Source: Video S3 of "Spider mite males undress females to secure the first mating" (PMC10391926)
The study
The authors observe Tetranychus urticae (green form) females during their final molt to adult, either guarded by one male or left without males, and compare behaviour and the duration of ecdysis.

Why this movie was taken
It shows the unguarded condition. One female in the quiescent stage before adulthood (teleiochrysalis) was placed alone on a bean leaf disc (1 cm diameter), adaxial side up. Continuous observation began when she turned silvery, about 2 h before ecdysis, as air fills the gap between old and new skin. Cracking of the exuvia is recognised by a cross-line in the middle of the dorsum. Single view, digital microscope (Leica DMS1000), natural colours, no stain or marker. No clock or scale bar is visible in the two frames supplied; frame interval and playback speed are not stated, and many frames are repeats.

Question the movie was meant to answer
How does a female molt with no male present, and how does each part of her body move relative to the old skin over time?

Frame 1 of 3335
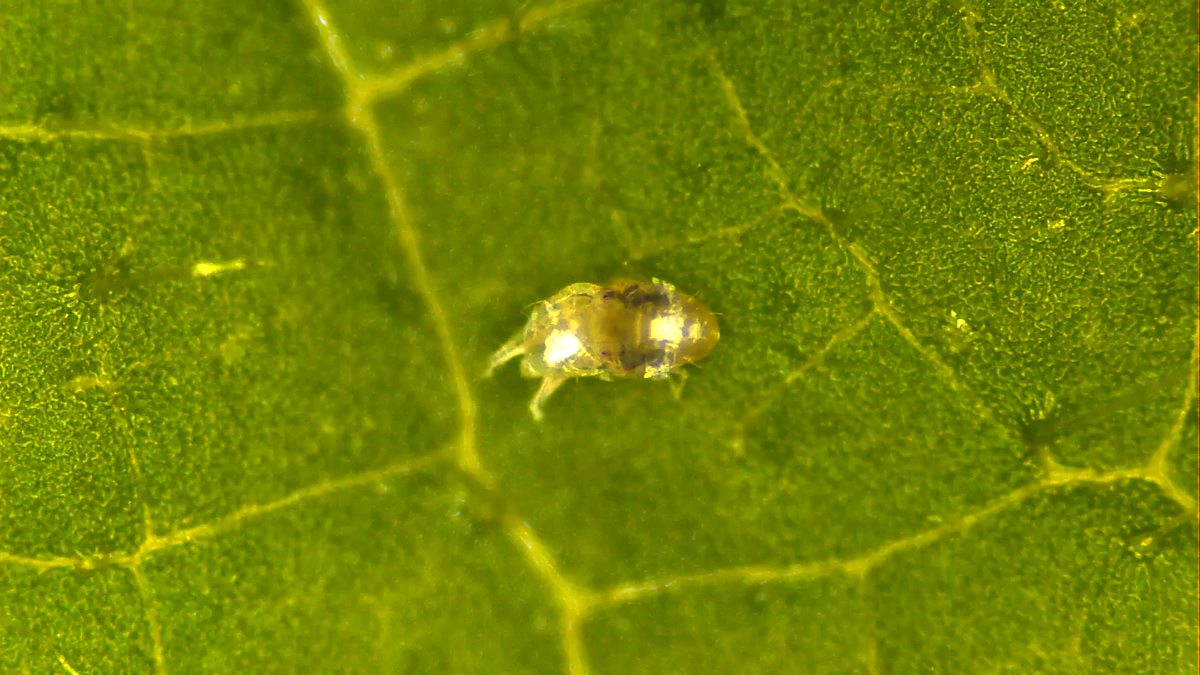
The system is a lone female two-spotted spider mite about to shed, or just starting to shed, her last juvenile skin. During the teleiochrysalis she stops feeding and walking while her epidermis separates from the old cuticle and lays down an adult one beneath it. In arthropods generally, enzymes then digest the inner old cuticle, and muscle contraction and hemolymph pressure force the thinned remainder open. In this species air enters the gap between the skins shortly before ecdysis, and the old skin cracks across the mid-dorsum. With no male to touch or pull her, the movie tests what her own movements achieve, and in what order body and legs come free.

She is late in this process: the silvery glare over her front and much of her hind body fits air beneath the exuvia. The forelegs are splayed, pale and translucent, so they may be partly emptied sheaths. Dark gut contents show through the hindbody, and paired reddish spots, probably her eyes, lie near mid-body, suggesting that her front end has already drawn back inside the old skin. A duller amber band crosses the mid-dorsum; it may be where the skin will split or is already parting, but a single frame cannot decide.

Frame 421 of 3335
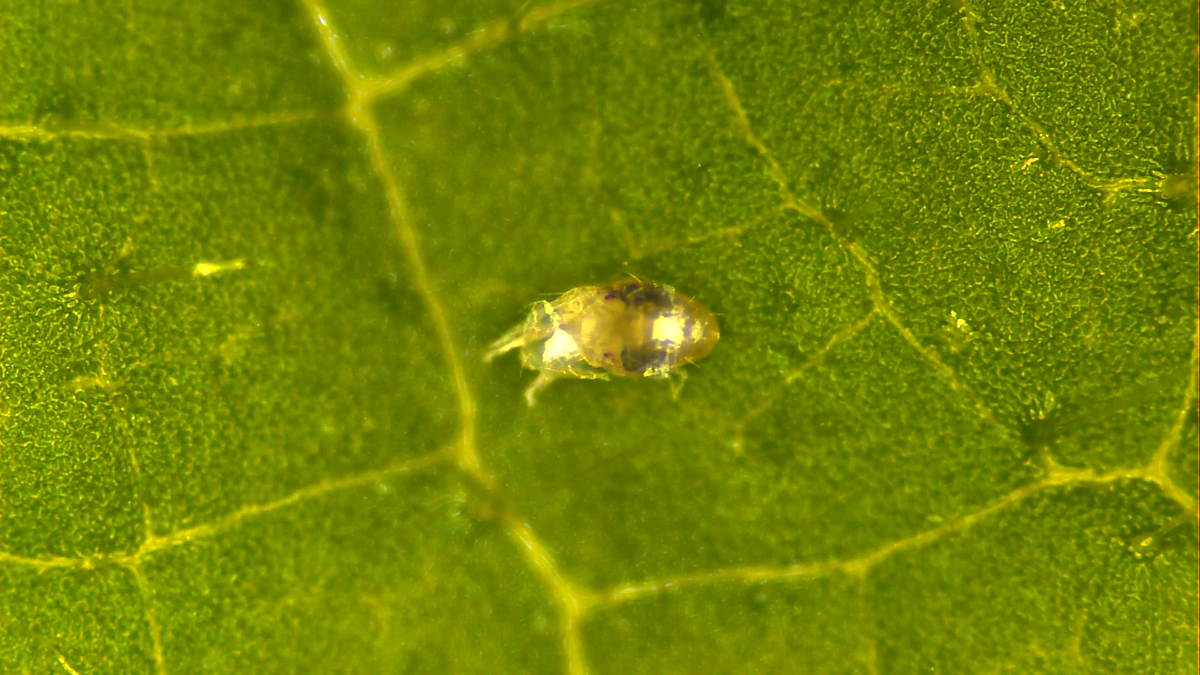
The female is working her front end free through what now looks like an open split across her back. Change is slow at first: the front sheath gradually wrinkles, and the whole front shell turns slightly toward her right, carrying the foreleg sheaths with it by about a quarter of the distance between her eyes. It is clearer late in the interval, when the silvery front cap narrows and crumples and a smooth amber zone widens behind it, around and ahead of the reddish eyes. That zone is probably her new cuticle, exposed as old skin and body separate.

Her hind tip stays in place and her eyes show no net shift, so the change is the front exuvia being displaced and collapsing. She probably drives this by swelling and flexing her body with muscle and hemolymph pressure while working her legs inside their sheaths, though no leg can be seen coming free. A fine pale cross-line between her gut patches fades soon after the start and returns only near the end, so it probably follows her posture or the lighting more than any tearing. The hindbody keeps its silvery sheen, which suggests the rear exuvia is still on.

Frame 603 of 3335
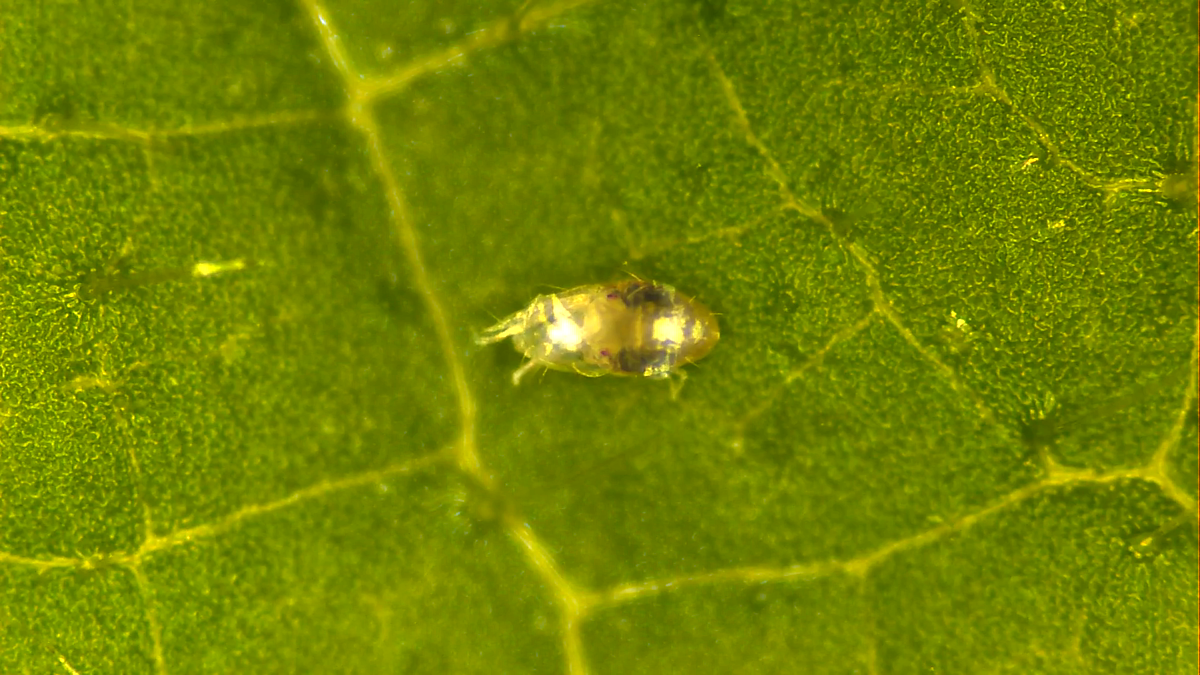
The female's front shell now pivots further toward her right and slides somewhat forward, off a body that stays in place. The pale foreleg sheaths and the separate left leg sheath travel together, sideways more than ahead, the left one by roughly a third of the distance between her eyes, while her eyes, hind tip and rear leg sheath barely move. The assembly lengthens a little because body and front exuvia are separating, not because she walks or backs away. The front skin shifts largely as a unit, and its broader glare fits an emptying, air-filled shell.

She probably pushes it from within, by pressing her still-enclosed legs against the sheath or by rhythmic swelling of the body, with her rear half as the anchor. Neither force is visible directly, and no leg is clearly free. The cross-line between her dark gut patches remains, and the hindbody stays silvery, so the rear exuvia probably has not moved. Without a male, her progress in this stretch is slow and gradual.

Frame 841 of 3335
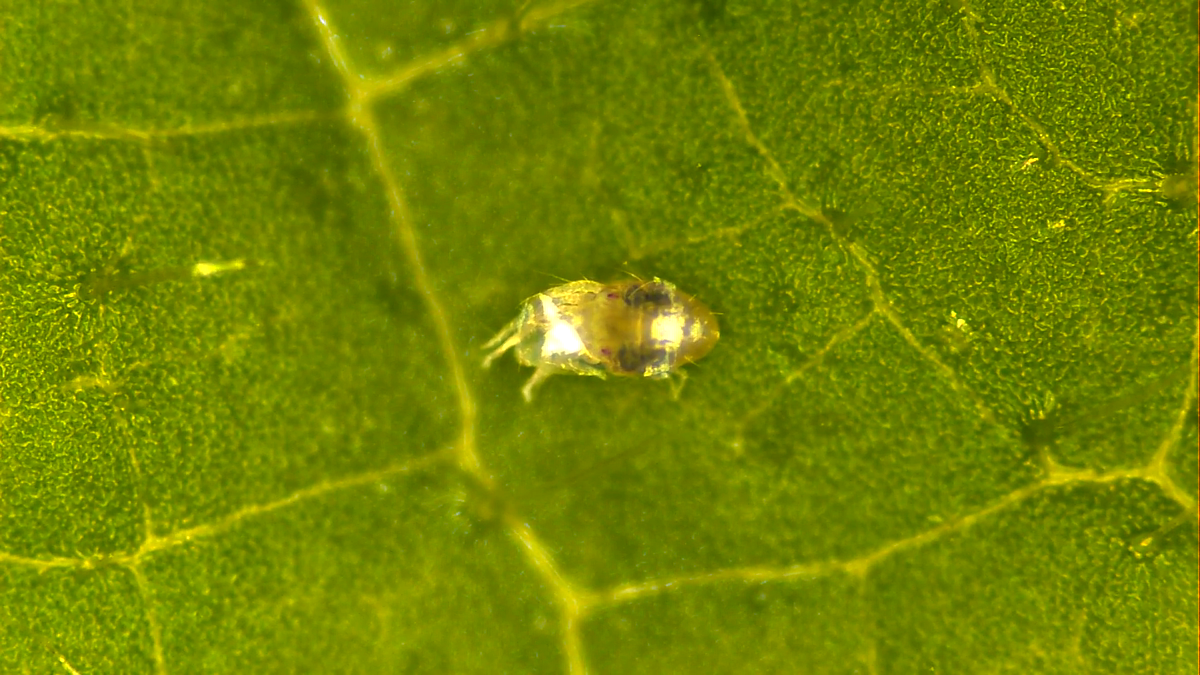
The female's front shell reaches the end of its swing toward her right and then reverses, so her effort so far rocks the old skin and has not yet released it. For most of the interval her body holds still while the old skin along her right flank gradually creases and the left leg sheath drifts a little further right. Late on, the shell turns quickly back toward her left and slides slightly backward onto her: the paired foreleg sheaths and the left leg sheath swing the same way together, and the right flank is left bulging and wrinkled. Her eyes, dark gut patches, hind tip and rear leg sheath keep their places, so the old skin is shifting around an anchored body.

She is probably pulling or flexing her legs unequally inside the shell, first on one side and then the other, which would work it loose. Passive recoil or buckling of a thin, emptying skin could add to the return. No leg is clearly free, and the rear half keeps its silvery sheen, so its exuvia is probably still on. My earlier description of gradual progress needs correcting: unaided, she advances unevenly, with slow shifts, an abrupt turn and some ground lost.

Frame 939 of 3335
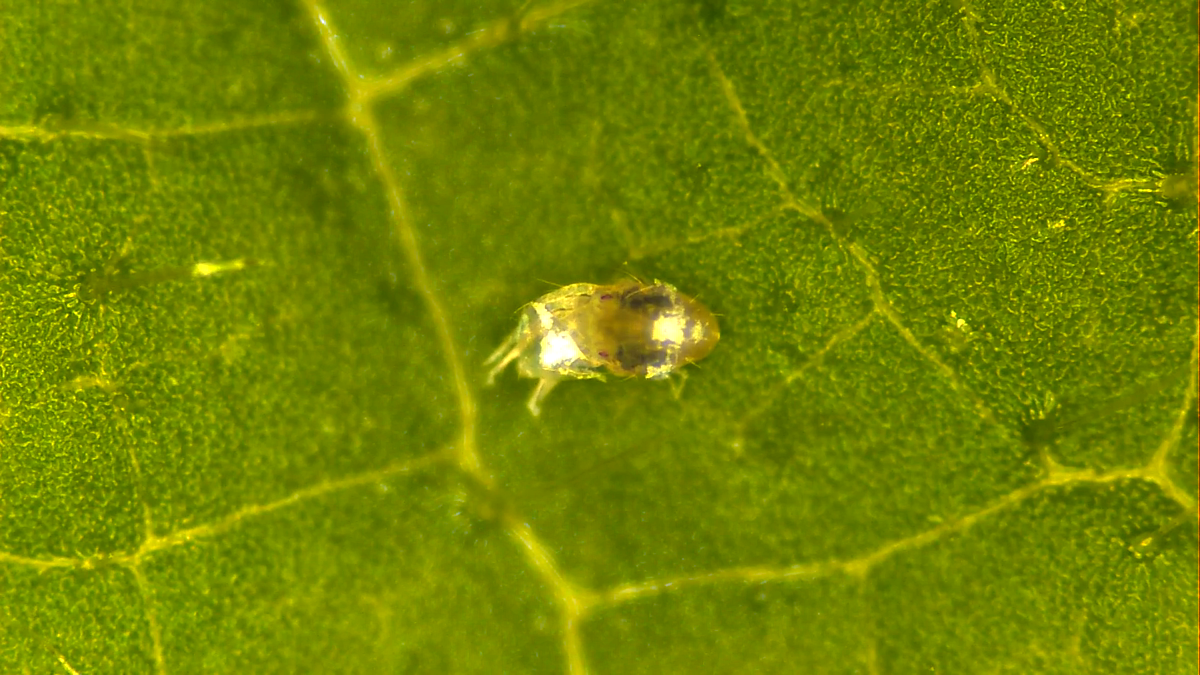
The female's front shell keeps turning toward her left, which brings it back almost to the orientation it had at the start of the movie. Its paired foreleg sheaths and separate left leg sheath move together, sideways and slightly back rather than forward, while the right flank stays bulged and creased. Her eyes, hind tip and rear leg sheath move little, so her rear half still serves as the anchor. The net result of this whole side-to-side rocking is a more wrinkled, looser shell with no clear forward gain.

Late in the interval, the cross-line between her dark gut patches fades and smooth amber cuticle looks more continuous there. The line faded and returned earlier without any lasting change behind it, so altered glare or a change of body posture explains this better than slippage of the rear exuvia. The hind sheen persists, so most of that skin is probably still on.

Uneven leg flexion inside the shell, or elastic return of the bent skin, would explain the swing. No leg is visibly free.

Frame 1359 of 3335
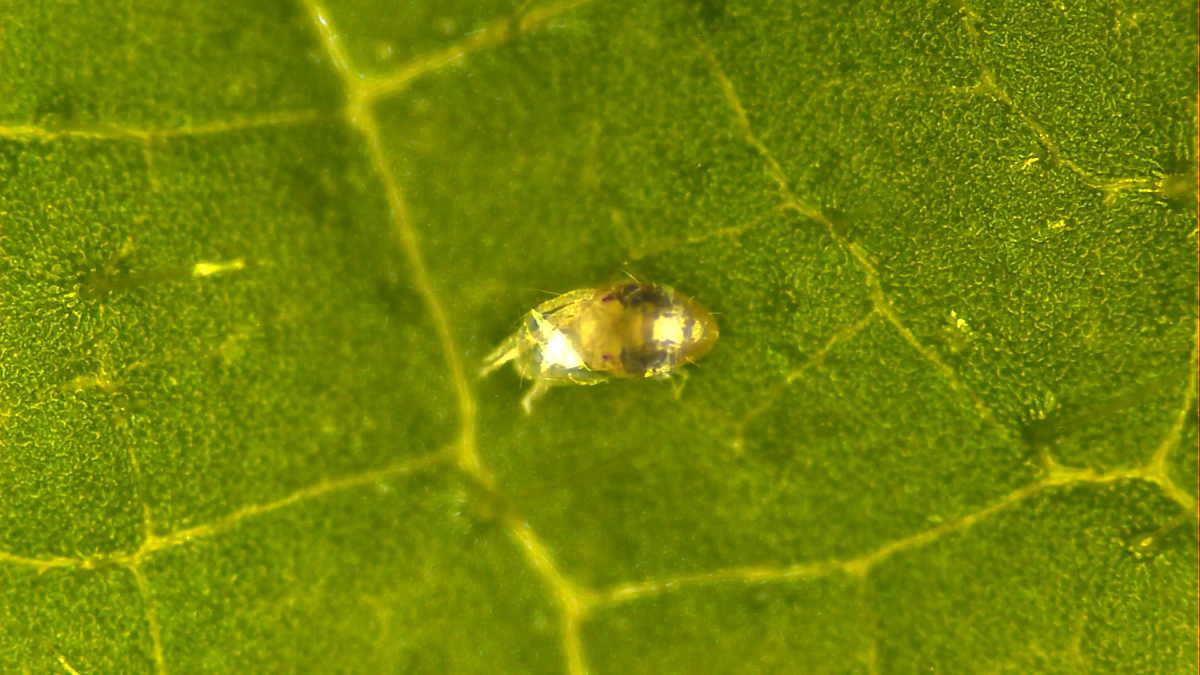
The female holds nearly still for much of this interval, then frees a little more of her front half in a late push. Between her eyes and the silvery front shell, the smooth zone becomes broader, paler and glossier, most clearly at the end; this is probably new cuticle exposed as the old skin moves away. The right flank of the shell loses its bulge and slopes inward, while the foreleg sheaths draw together and creep slightly forward. The earlier leftward pivot therefore did not simply continue.

Her eyes shift slightly backward while her hind tip and rear leg sheath hold their places, so she is probably contracting her front body toward the anchored rear and drawing her legs out of their sheaths. Internal fluid redistribution or a slight body roll could also alter the pale zone. The silvery margin beside her right gut patch shrinks, perhaps because the rear skin is loosening there, but the central hind sheen persists. No leg is visibly free.

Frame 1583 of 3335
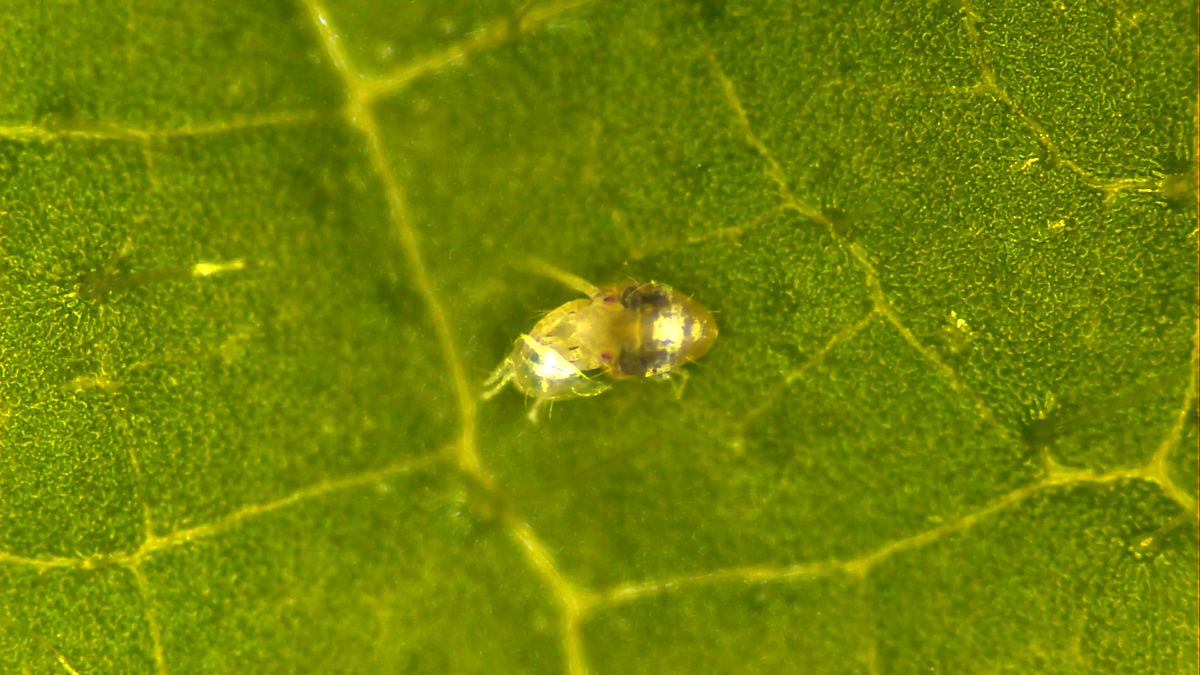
The female has freed her first leg, the first clear release of a limb. After a long, nearly still phase, a slender leg emerges abruptly on her right, beside the eye. It reaches outward and forward, then swings further from the body and blurs toward its tip, probably because she is lifting it off the leaf. Its position suggests one of the two front pairs, but which one is unclear.

As the leg comes out, the front shell tips toward her left. Its open rear edge stands away from her flank, and more translucent front body, with setae, is exposed on the right. The right side therefore frees first, supporting the earlier idea of uneven peeling. She probably built up tension by flexing the leg until it slipped from its sheath; stored strain in the bent shell may have helped.

Her hindbody stays anchored and silvery. The cross-line between the gut patches is distinct again, so its earlier fading was probably glare rather than the rear skin slipping.

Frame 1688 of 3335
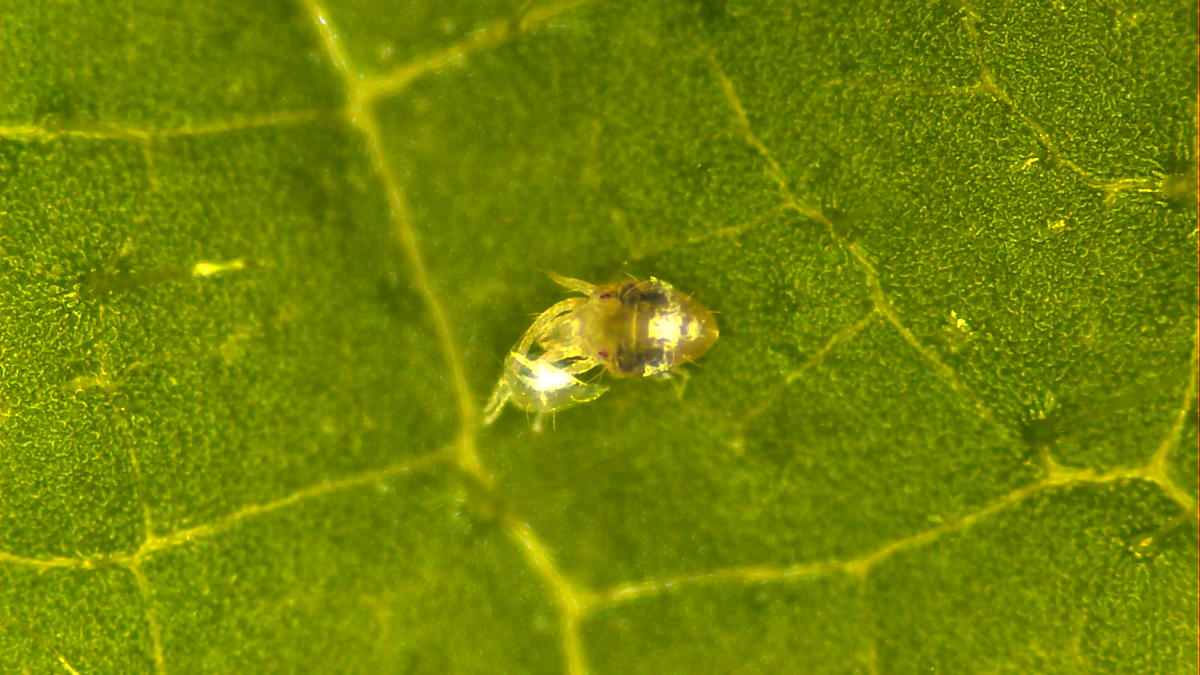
The female is now drawing her remaining front legs out of the shell, which still grips them toward their tips. The freed right leg first shortens quickly and its tip comes into focus, so she has probably flexed and lowered it, perhaps for purchase on the leaf. After a pause, the front shell swings steadily further toward her left. Gaps open between it and her mouthpart region, bridged by slender limbs: a long, arched one on her right and shorter strands beside her left eye.

The arched limb arises ahead of the freed leg, so it is probably right leg I and the free one leg II. The right margin I earlier took for exposed front body was probably largely this leg.

Her eyes and hind tip barely move, so she is probably straightening and pulling the trapped legs against the anchored rear, levering the shell away. The hind sheen and cross-line persist, so the rear skin is probably still on.

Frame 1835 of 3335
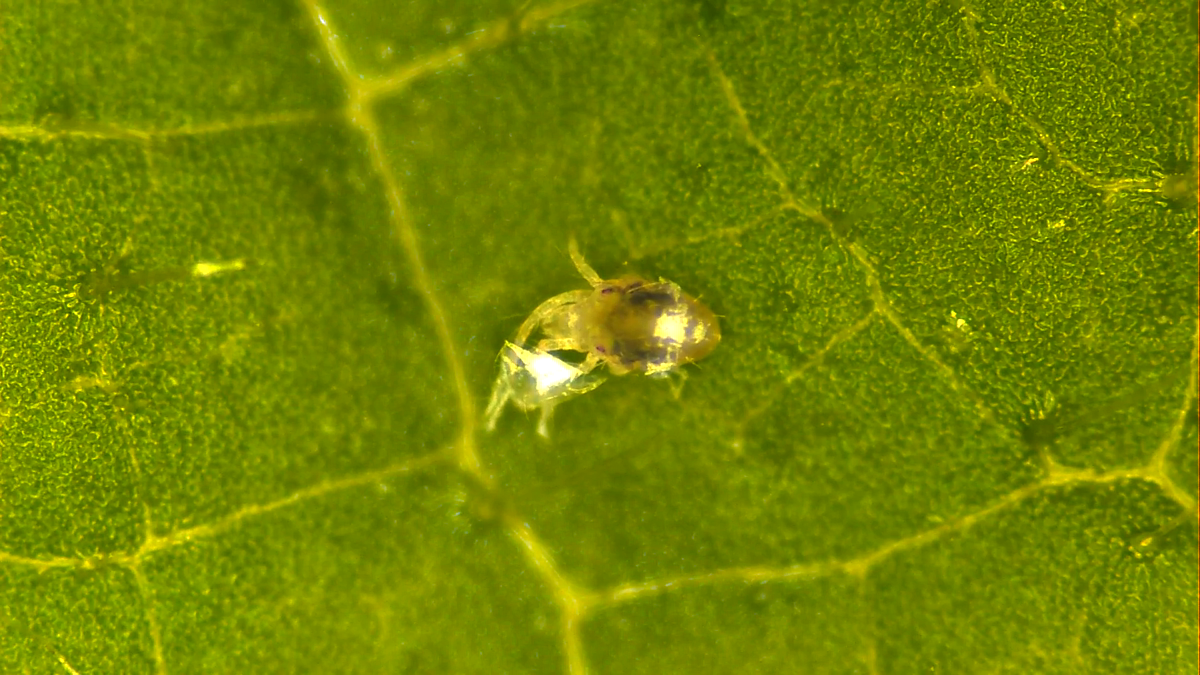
The female now uses her freed right leg while the other front legs stay caught in the shell. For most of the interval that leg points forward and barely moves. Late on it swings abruptly outward, nearly perpendicular to her body, and her eyes shift slightly toward the same side. She is probably bracing or reaching for purchase, although the blurred tip suggests the leg is lifted rather than planted. The arched right limb and inner strands still bridge to the shell, whose rim sharpens and rises into a peak as the limbs pull against it. No second leg is free.

Midway, the cross-line between her gut patches disappears and stays gone, leaving smooth amber back up to the silvery hind patch. The rear exuvia's front edge may be starting to slip backward, exposing new cuticle. However, this line has faded and returned before, so glare remains possible. Her hind tip and rear leg sheath stay nearly in place, and most of the hind sheen persists.

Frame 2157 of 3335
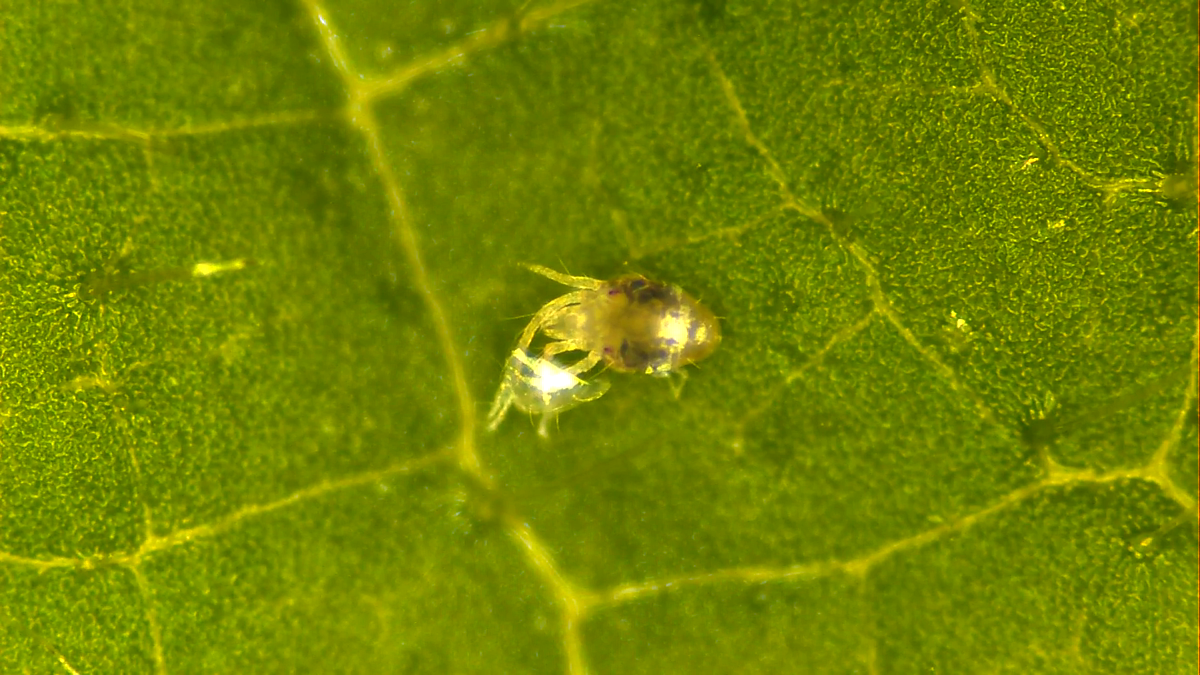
The female is separating the left rear of the front shell from her flank while at least three front limbs still run into it. For the first part of the interval she barely moves. Then the shell's left rear edge, with its blunt leg sheath, comes away from her side, leaving a distinct limb bridging the gap beside her left eye. The shell's peaked rim later flattens and rounds, and the arched right limb looks thicker and more exposed, as if strain has eased while the limbs slide out. She is probably drawing them back by flexion, but no second leg is clearly free.

Her freed right leg makes two abrupt forward swings: one around two-thirds of the way through, after which it draws back outward, and a second near the end, after which it stays forward and comes into focus along its length, perhaps lowered to seek purchase.

Her gut patches look less covered by silvery skin, and the sheen at the left hind margin shrinks while her hind tip stays put. The rear skin may be loosening, but the cross-line, though still absent, has come and gone before and so is poor evidence for slippage; altered glare could account for all of this.

